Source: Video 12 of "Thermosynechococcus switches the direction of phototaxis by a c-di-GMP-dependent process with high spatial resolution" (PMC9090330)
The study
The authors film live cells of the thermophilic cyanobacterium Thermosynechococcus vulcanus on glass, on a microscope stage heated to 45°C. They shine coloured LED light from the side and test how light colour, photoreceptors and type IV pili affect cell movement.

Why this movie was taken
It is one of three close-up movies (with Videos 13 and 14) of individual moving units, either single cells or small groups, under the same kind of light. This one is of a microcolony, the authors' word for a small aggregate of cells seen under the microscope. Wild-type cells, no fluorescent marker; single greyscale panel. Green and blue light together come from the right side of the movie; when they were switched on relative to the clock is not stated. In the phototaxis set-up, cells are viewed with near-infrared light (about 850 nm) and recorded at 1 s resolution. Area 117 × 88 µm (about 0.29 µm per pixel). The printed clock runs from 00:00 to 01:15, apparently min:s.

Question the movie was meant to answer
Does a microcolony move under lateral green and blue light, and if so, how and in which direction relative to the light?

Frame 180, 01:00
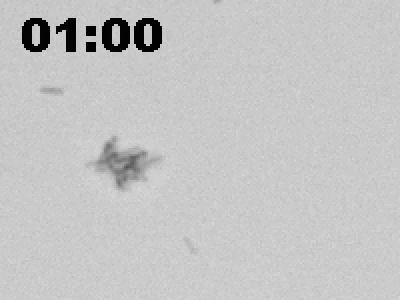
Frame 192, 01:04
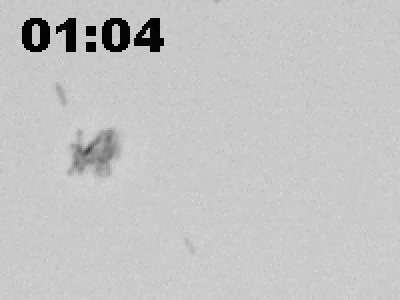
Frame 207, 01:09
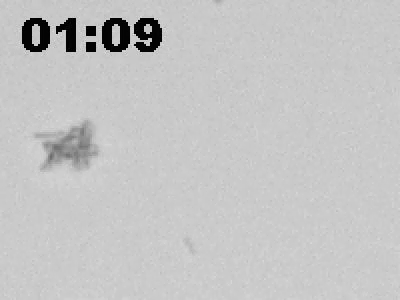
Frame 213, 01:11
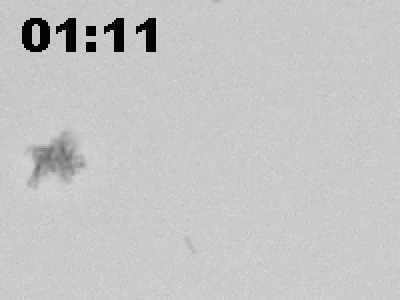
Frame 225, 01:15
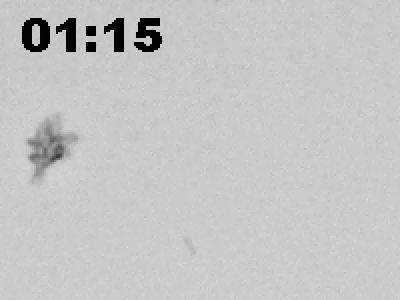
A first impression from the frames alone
Rod and colony leg point at each other across a gap, then close it and travel together. Frames: by 62-64 s the rod has stopped retreating from the lamp and swings one pole toward the colony. The colony already carries a leg on that flank. At 64 s the leg tip and the rod's near pole are still separated by roughly 9 µm. The gap closes by 67-69 s with both partners moving, and the rod then moves with the group. Known: type IV pili act over several micrometres and bind surfaces and other cells. Inference: a pilus from the rod or the leg may have reeled the two together, so a colony could recruit cells at a distance. Chance collision between two wandering bodies, followed by sticking, remains a real alternative.

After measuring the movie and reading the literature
A lone cell meets and joins a microcolony
In one event, a wandering bacterial rod turned end-on to a crawling microcolony, both closed the gap and the rod merged with it, but whether they met by chance or a pilus reeled them together cannot be told from this movie.

A microcolony of Thermosynechococcus creeps away from a lamp on the right while a lone rod wanders ahead of it. Late in the movie they meet. The first reader saw them point at each other, close the gap and travel together, and wondered whether a pilus had reeled them in. That cause is untested here: no pilus can be seen, and there is one event.

The meeting is real. From 61 to 67 s the rod's axis stays within 21° of the line to the nearest colony edge while the gap falls from 17.6 to 1.5 µm. Rod and colony each moved toward the other in 6 of 7 steps. The merged object has their combined area, and no free rod reappears. Two details need softening. The facing leg is lost at 66 s, before contact, and a different-looking stub meets the rod. After about 71 s the rod cannot be picked out.

At 44-46 s the same pair had been 3.5 µm apart. The rod then lay side-on and left. So 1 of 2 close approaches ended in merger, and being within reach was not enough.

Scrambling the tracks gives a divided answer. Sliding the rod against the colony in time matches the aligned run at 11 of 72 lags and the run of approach at 36 of 72. Both appear at only 4 of 72, and the real aligned run is the longest among the rotated axes tested. Closing also sped up until 65 s. On the other side, speeds are ordinary and the colony was already heading that way. I favour chance meeting and adhesion at about 55%, with pilus reeling at about 33%. A stricter null, requiring alignment and approach together, was not run.

The field movies do not settle it. Mobile rods 5-10 µm from colonies point at them above the time-shift null clearly in 1 of 4 movies, Video 4 (31% against 23-24%), with weaker excesses in Videos 6 and 7. In Video 4 rods that have just appeared are as aligned as rods about to vanish, so arrival is not singled out. Tracked rods show no net approach at 2-10 µm in 2 of 2 movies, a test that loses captured rods.

The source paper reports microcolony formation and plots this colony in Figure 6A, with the rod undiscussed. Its beads retract from up to about 9 µm, so a link in the last seconds is possible. Pulling into clusters is known in gonococci and assumed in cyanobacterial models. Labelled pili during approaches at sub-second intervals would decide it.

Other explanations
1. A pilus from rod or colony reels the two together (about 33%).
For: the three points listed against chance; polar pili whose beads retract at 2.68 µm/s from up to about 9 µm, so reach suffices from 64 s. In Video 4, mobile rods at 5-10 µm point at colonies more than the null (31% within 20° vs 23-24%); smaller excesses occur in Videos 6 and 7.
Against: alignment and closing began at 15-18 µm, beyond one recorded bead track (pili from both sides could span it). Pilus speed is like ordinary crawling speed, so it does not discriminate. Tracked rods show no net approach at 2-10 µm, although lost captured rods bias that test. In Video 4 at 5-10 µm newly appeared rods are as aligned as vanishing ones (33% and 33%), so the bias has no arrival signature. The near miss also counts against.

2. Both respond alike to light or surface tracks and converge (about 9%). For: both have net motion away from the lamp. Against: the rod moves slightly toward the lamp at the end. Surface tracks are untested.

3. Overlap at different heights rather than joining (about 2%). For: single plane. Against: no rod emerges through 75 s.

4. Drift, splicing or segmentation artefact (<1%): excluded by checks.

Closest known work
Nearest: PMC4565587 (opened), pilus-driven clustering in Neisseria gonorrhoeae. It cites Merz, So and Sheetz for a tweezer-held cell pulled to a cluster, and shows colonies about 8 µm apart that wait and then merge. Same: attraction at pilus range into a colony. Differs: species, round cells, no light. Left as new: one 1-s record of a rod turning end-on and merging with a moving cyanobacterial colony, mechanism unknown.
PMC8132470 (opened): model, pili pull colonies together in seconds; simulation of Neisseria.
PMC5736714 (opened): Synechocystis model with pilus links between neighbours within a set range; spherical cells.
PMC8609350 (opened): review stating that cells within a couple of cell lengths can attach by pili; no rod-colony event in the passages read.
PMC7690835 (opened): review of cyanobacterial pili and flocs; no such event in the passages read.
PMC11434263 (not opened, opening only): Thermosynechococcus coaggregation with Chloroflexus.
PMC9090330 (source, opened).

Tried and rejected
- Leg-to-pole handshake: the leg cannot be followed past 65 s.
- Acceleration with shrinking gap: r=0.13 over 7 steps, though closing did speed up from 60 to 65 s.
- Attraction in the field movies: tracked radial velocity at 5-10 µm was -0.09±0.08 (Video 4) and -0.39±0.08 µm per step (Video 2). Captured rods drop out and no positive control was run, so this null does not exclude pulling. At 10-15 µm in Video 2 mobile rods were slightly toward (0.45 vs null 0.13±0.24).
- Uniform-angle null replaced by time shifts, because gap binning favours end-on rods.
- Pointing results that favour the pilus idea: Video 6 at 5-10 µm, vanishing rods 29% vs 23±2, newly appeared 29% vs 23±3; Video 7 at 10-15 µm, mobile mean angle 41.9° vs 45.0±0.7. Against: Video 7 at 5-10 µm, 42.8° vs 44.3±1.1; Video 2 at 5-10 µm, 28% vs 23±2 but mean 42.4° vs 43.7±1.3. Many bins were tested without correction.
- Video 4 at 2.4-5 µm (35% vs 24%) not relied on: half-attached cells and colony legs may be counted.
- Video 7 frames 75-150 span a change of light, so it is not a pure green+blue replicate.

